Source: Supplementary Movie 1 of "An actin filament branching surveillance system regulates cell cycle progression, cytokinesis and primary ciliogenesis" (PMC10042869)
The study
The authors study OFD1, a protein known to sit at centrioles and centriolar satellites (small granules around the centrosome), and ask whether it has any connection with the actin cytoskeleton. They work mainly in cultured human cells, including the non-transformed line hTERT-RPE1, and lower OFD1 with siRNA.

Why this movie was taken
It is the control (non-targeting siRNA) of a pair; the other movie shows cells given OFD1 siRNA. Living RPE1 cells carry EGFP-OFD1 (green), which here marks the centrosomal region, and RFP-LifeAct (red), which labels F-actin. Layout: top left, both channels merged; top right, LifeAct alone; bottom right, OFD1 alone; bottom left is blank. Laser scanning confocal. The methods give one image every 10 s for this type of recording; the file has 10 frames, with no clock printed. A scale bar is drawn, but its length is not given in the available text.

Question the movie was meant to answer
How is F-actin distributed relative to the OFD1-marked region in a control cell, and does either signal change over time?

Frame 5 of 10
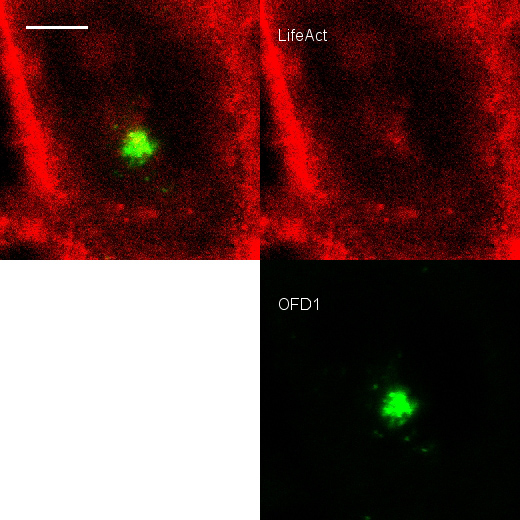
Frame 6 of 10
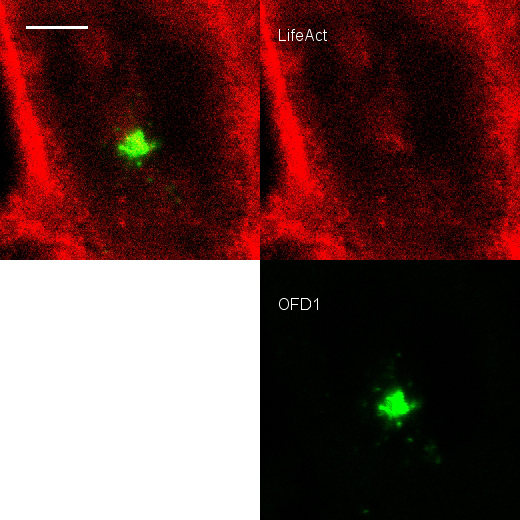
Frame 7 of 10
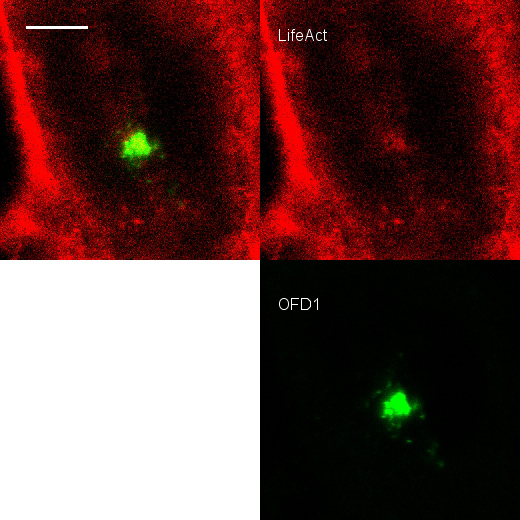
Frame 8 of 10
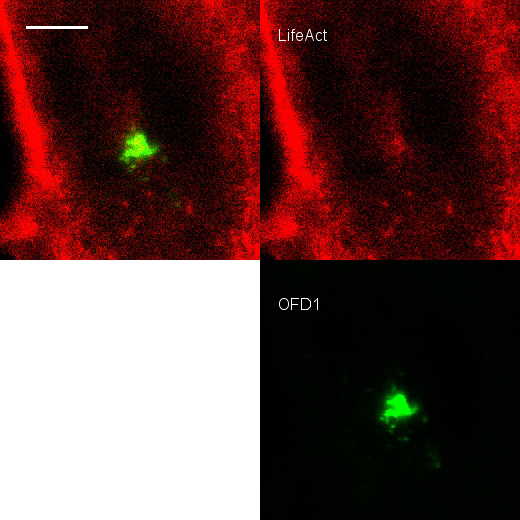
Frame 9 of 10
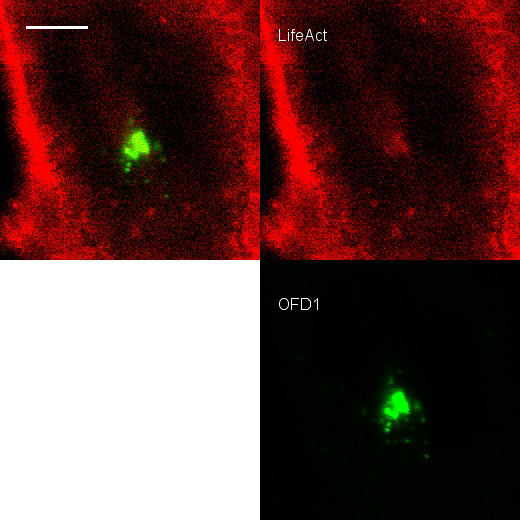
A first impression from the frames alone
The shapes of the OFD1 cluster and the central LifeAct patch appear to open and close together. Seen: LifeAct is focal or compact in frames 5, 7 and 9, when the OFD1 cluster is also compact. It is a streak, drawn out or broken in frames 6, 8 and 10, when the cluster has projections, is triangular or is loosened. The clearest step is 9 to 10, when both loosen in the same interval. Known: satellites move on microtubules, and actin can assemble at centrosomes in some cells. Inference: a shared actin or membrane scaffold could gather satellites and relax, or satellite packing could shape the actin pool. Common alternatives are a focus change affecting both channels, or partial EGFP bleed-through from a saturated cluster. Six frames make this suggestive only.

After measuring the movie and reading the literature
Matched actin and OFD1 shapes: possible colour leakage
In one control cell the red actin signal carries a faint same-moment copy of the green OFD1 pattern, which looks more like green light leaking into the red channel than a shared movement, and the described opening and closing together holds clearly only for the last step.

The test that would settle this, EGFP-OFD1 without LifeAct under the same settings, does not exist in the paper. The one other two-colour OFD1 movie, the knockdown, shows no link, but its green gain seems higher, so it does not decide. Everything below is one cell and ten frames.

OFD1 marks granules clustered around the centrosome; LifeAct shows a faint actin patch beside and over them. The first reader thought the two open and close together in frames 5-10. As a claim about shape this mostly fails. Frame 8, described as a streak, is no less compact than frames 5 or 7, and the actin area is larger in 'compact' frame 9 than in 'broken' frame 10. Solidity of the two signals does not correlate (rho 0.25, p 0.48). One of five late steps fits clearly: from 9 to 10 OFD1 spreads from 536 to 652 pixels while actin dims and loosens. Brightness does better than shape: the patch is brighter when more of the OFD1 core is clipped (detrended r 0.68, p 0.036).

A test without shape labels finds a weak shared pattern. With trends removed, red resembles green of the same frame more than of others (r 0.26, p 0.0003), positively in 9 of 10 frames. Displaced regions do not show it, and an artificial 5% leak is always detected.

Green light leaking into red is my favoured cause. The link has no delay and hardly any offset; red rises by 0.10-0.13 per green level at the core, the skirt, the outer ring and detached granules; and subtracting one fraction of green removes it in all three zones. Against this, red excess is positive in only 28 of 41 granule measurements and does not rise with granule brightness, and the intervals are wide. Actin carried by each granule could look similar, and OFD1 binds Arp2/3 and WASH.

Leakage is not everything. After subtraction the patch still varies about twofold and still falls at the last step. That fits the authors' 'highly dynamic F-actin cloud'. Focus markers are steady, though a small shift is possible.

The paper quantifies fixed phalloidin staining in 35 and 31 cells, which this does not touch. It shows OFD1 fusion, fission and drug-induced condensation, but I found no in-step coupling there. Satellite motion and centrosomal actin are known separately. What is seen is a weak simultaneous link; its cause is untested, and a common scaffold is not supported.

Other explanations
1. Actin carried by each OFD1 granule, moving with it. For: OFD1 binds Arp2/3 (Fig. 1a, b) and pulls down WASH (Supp Fig. 1c), and red excess is independent of granule brightness. Against: needs similar red-to-green ratios at core and granules. 0.15.
2. Shared scaffold that gathers and relaxes both (first reader). For: 9-10 step; brighter red when the OFD1 core has more clipped pixels (detrended r 0.90, frames 5-10). Against: solidity does not co-vary (rho 0.25, p 0.48), frame 8 does not fit, centroids do not move together (r 0.07, 0.19). 0.10.
3. Focus shift. For: single planes, would affect both channels at once. Against: steady edge sharpness and texture. 0.15.
4. Chance. Against: p 0.0003 and displaced controls; but one cell. 0.05. Noise alone can account for the compact/loose labels in 5-9.

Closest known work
Nearest is PMC10042869 itself (passages and figures opened): a dynamic centrosomal actin cloud, and Arp2/3 inhibition condensing OFD1 and other satellite proteins over hours to days. Same structures; differs in giving no frame-by-frame coupling. PMC6545563 (passages opened): WASH/Arp2/3-dependent centrosomal actin, RFP-Lifeact live in HeLa at mitotic exit, no satellites. PMC6070812 (passages opened): live GFP-CEP131 satellites explore locally, step and form/dissolve at 8 s intervals; explains green changes without actin. PMC4802043 and PMC6893363 (search openings only): centrosomal F-actin in lymphocytes and neurons. Left as new: only the in-step change within 10 s, which one cell with likely leakage does not establish.

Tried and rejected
Area, solidity and spread correlations: no consistent relation. Censored fit of hidden green in the clipped core: relation to red not significant (rho 0.53, p 0.12), so leakage is not shown to explain bright frames 7-9. Movie 2 as a clean no-leak control: not accepted, because green noise per level is about 2-2.5 times greater at 20-80 levels, implying higher gain, though that proxy contains some structure. A noise null with a misplaced centre was discarded and redone. Granule brightness dependence, which leakage predicts, was tested and not found. Clipping depth against red: no relation (rho -0.02).

